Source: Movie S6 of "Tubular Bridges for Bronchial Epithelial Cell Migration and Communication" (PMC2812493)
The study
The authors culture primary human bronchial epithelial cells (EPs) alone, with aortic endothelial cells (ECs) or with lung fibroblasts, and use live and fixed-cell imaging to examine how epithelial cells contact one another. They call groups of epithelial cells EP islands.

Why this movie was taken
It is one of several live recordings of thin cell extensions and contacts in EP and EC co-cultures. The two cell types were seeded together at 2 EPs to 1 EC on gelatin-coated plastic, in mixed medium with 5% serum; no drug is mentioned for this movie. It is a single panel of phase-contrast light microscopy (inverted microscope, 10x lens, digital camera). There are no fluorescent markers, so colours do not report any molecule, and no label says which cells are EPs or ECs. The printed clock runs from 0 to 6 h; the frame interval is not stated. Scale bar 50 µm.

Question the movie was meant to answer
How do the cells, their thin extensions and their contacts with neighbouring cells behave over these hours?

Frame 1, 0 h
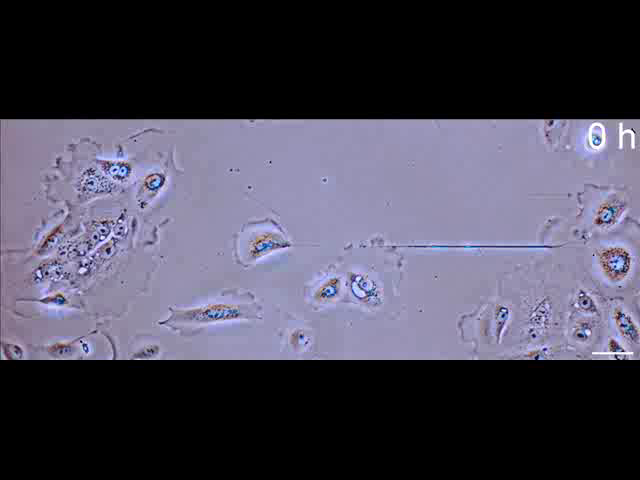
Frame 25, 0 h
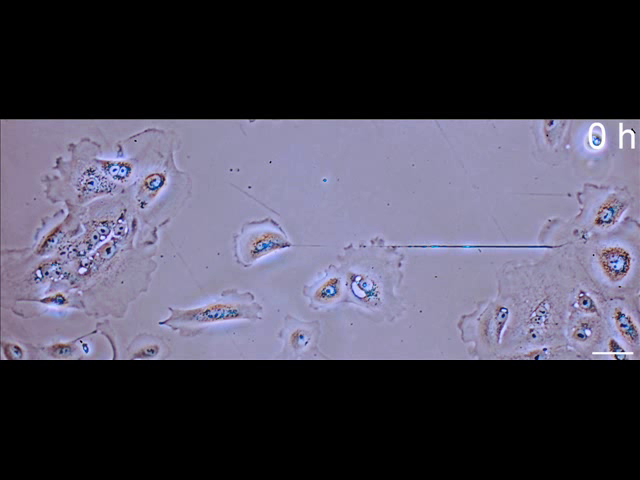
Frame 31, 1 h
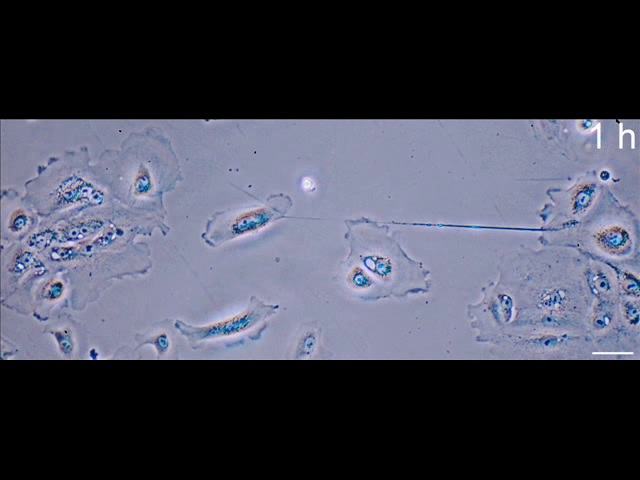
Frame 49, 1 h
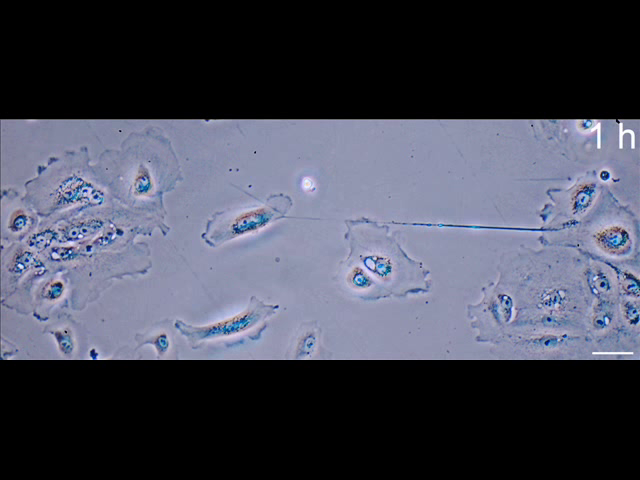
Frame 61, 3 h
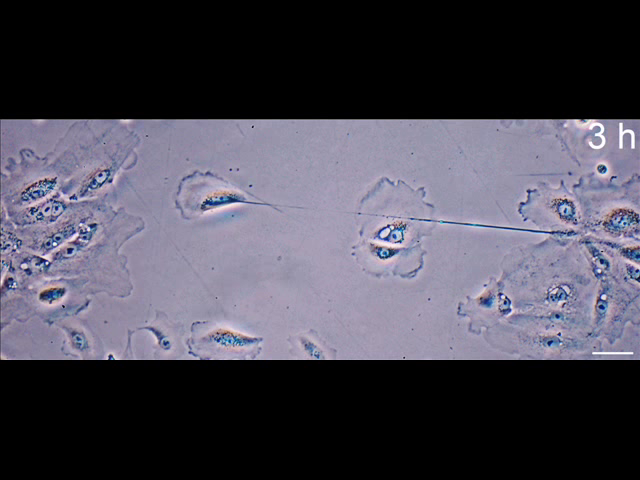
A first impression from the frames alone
The far end may be an adherent foot or cell fragment rather than a junction with a resident cell. Seen: at 0 h the dense cable becomes a thin curved thread that passes a pale arc-shaped margin and ends in a compact granular clump with no visible nucleus, between cells. At 1 h a granular streak lies at the end, at 3 h a tapered fringe of granular material, at 4 h short dark stubs, at 5 h a hook, and at 6 h the end crosses the upper cell's granular body. Inference: the end may be the lone cell's own left-behind foot or a membrane remnant stuck to the group. The structure would then be one cell's very long tail rather than a bridge joining two cytoplasms. Insertion into a resident cell is not excluded.

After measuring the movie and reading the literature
Long cell tether ends in nucleus-free granular tip
In one long thread between lung lining cells, the far end looks in six of six photographs like a small granular piece without a visible nucleus, and it shifts in the same direction as one neighbouring cell; whether it is the lone cell's own foot or part of that neighbour cannot be told from these images.

Who owns the far end of this half-millimetre tether: the lone cell, or a resident of the group? The deciding tests, membrane labelling and junction staining, do not exist for this movie, so ownership is not settled.

The file holds six photographs of one tether, registered to about one pixel by background specks. In 6 of 6 the cable ends in granular material without a separate visible nucleus. At 6 h it overlies a cell body and its ending is least certain. The description holds; the inference is harder.

The tip moved 61 µm on the dish, so it is not fixed to the plastic. The upper resident nucleus moved 94 µm in the same direction, and their separation fell from 37 to 9 µm. This is convergence, not rigid attachment: movement relative to that nucleus was only modestly smaller than movement on the dish. In the 5 of 6 stills where two beads were readable, the part from the lone cell to the first bead grew from 180 to 348 µm while bead to tip stayed at 129-148 µm. Lengthening thus appears to lie on the lone cell's side. Against this, bead to cable bend rose to 126 µm at 5 h, bead identity is by eye, and the automated check did not confirm it at 5-6 h because its search range was too short. Such lengthening would also fit a two-cell bridge.

Of five other movies opened, one (S4) clearly shows a single cell making a granular nucleus-free foot and drawing out a thread. S5 is mixed: its end begins as a tail and later looks like the corner of a nucleated cell. S1 and S3 end at nucleated islands or cells, and S7 is undetermined. A foot is therefore possible in this system, but it is not the rule.

I put the tail-with-docked-foot reading at about 50% for this tether, against about 38% for a process or junction of the resident cell. Mechanism and cytoplasmic continuity are untested.

The paper already describes S6 as a cell leaving an island while staying connected and shows granular tips; Figure 5 shows other bridges joining nucleated cells. Figure S2 and Methods were not read. Closed-ended epithelial tubes are known in urothelium. What is left as new is small: measurements of one end and a question that mosaic membrane labelling would answer.

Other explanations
1) A process or junction of the upper resident cell, left when two touching cells separated (about 38%). For: the paper describes separation for S5 and S6; the tip closes on that cell's nucleus; S5's end becomes a resident cell's corner. Against: no visible continuity with that cell at 0-3 h. It overlaps with docking by a junction.
2) Open cytoplasmic bridge (about 9%). For: the authors infer connectivity for type I bridges from actin, microtubule and E-cadherin staining. Against: not testable here; the paper says transfer is not proven.
3) Foot or remnant fixed to the plastic, or chance debris (about 3%). Against: tip moved 61 µm relative to fixed specks, and a granular end recurs in six stills. A crawling foot, as in S4, is not excluded and belongs to the first explanation.

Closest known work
Nearest: PMC2812493 (opened in part), the source: same movie, separation mode and granular feet at tips already shown. What remains new is only the measured behaviour of one S6 end and the question of who owns it.
PMC9806176 (opened passages): urothelial TNTs with a distinct boundary between donor tube and target cell and Cx43 at the end. Same: an epithelial tube ending closed on another cell. Differs: molecularly tested there, untested here; no multi-hour behaviour of the foot in the passages read.
PMC13237313 (opened passages): review; cell dislodgement and N-cadherin-linked close-ended connections are established.
PMC8967236: attempted, not in the open collection; known only through that review.
PMC9786993, PMC11473597: search abstracts only; retraction fibres left by migrating cells.

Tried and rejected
Automated bead-pattern correlation did not support the bead reading at 5 and 6 h: best shifts were -9 and -7 px (r 0.68, 0.73), whereas my bead positions imply about -47. The search range stopped at -45 px, so this test could not have found -47 and is invalid there rather than a fair refutation; it was not rerun because the call limit was reached. At 0 h it gave -5 (r 0.78; second best 0.76), at 3 h 0 (r 0.86; second 0.83): compatible but not decisive. Bead identity is therefore by eye, and other gaps exist along the cable, so selection bias is possible. In S5 beads move relative to each other by eye, so beads are not reliable fixed marks in general.
Scratch matching failed through low or aliased correlations; specks were used. Dark-pixel counts near the tip rose from 66 to 254 px and were discarded because cell bodies enter the window. 4 h beads were excluded because a cell covers the cable. My earlier version claimed the end was carried by the neighbour and put the tail reading at 60%; both were narrowed.

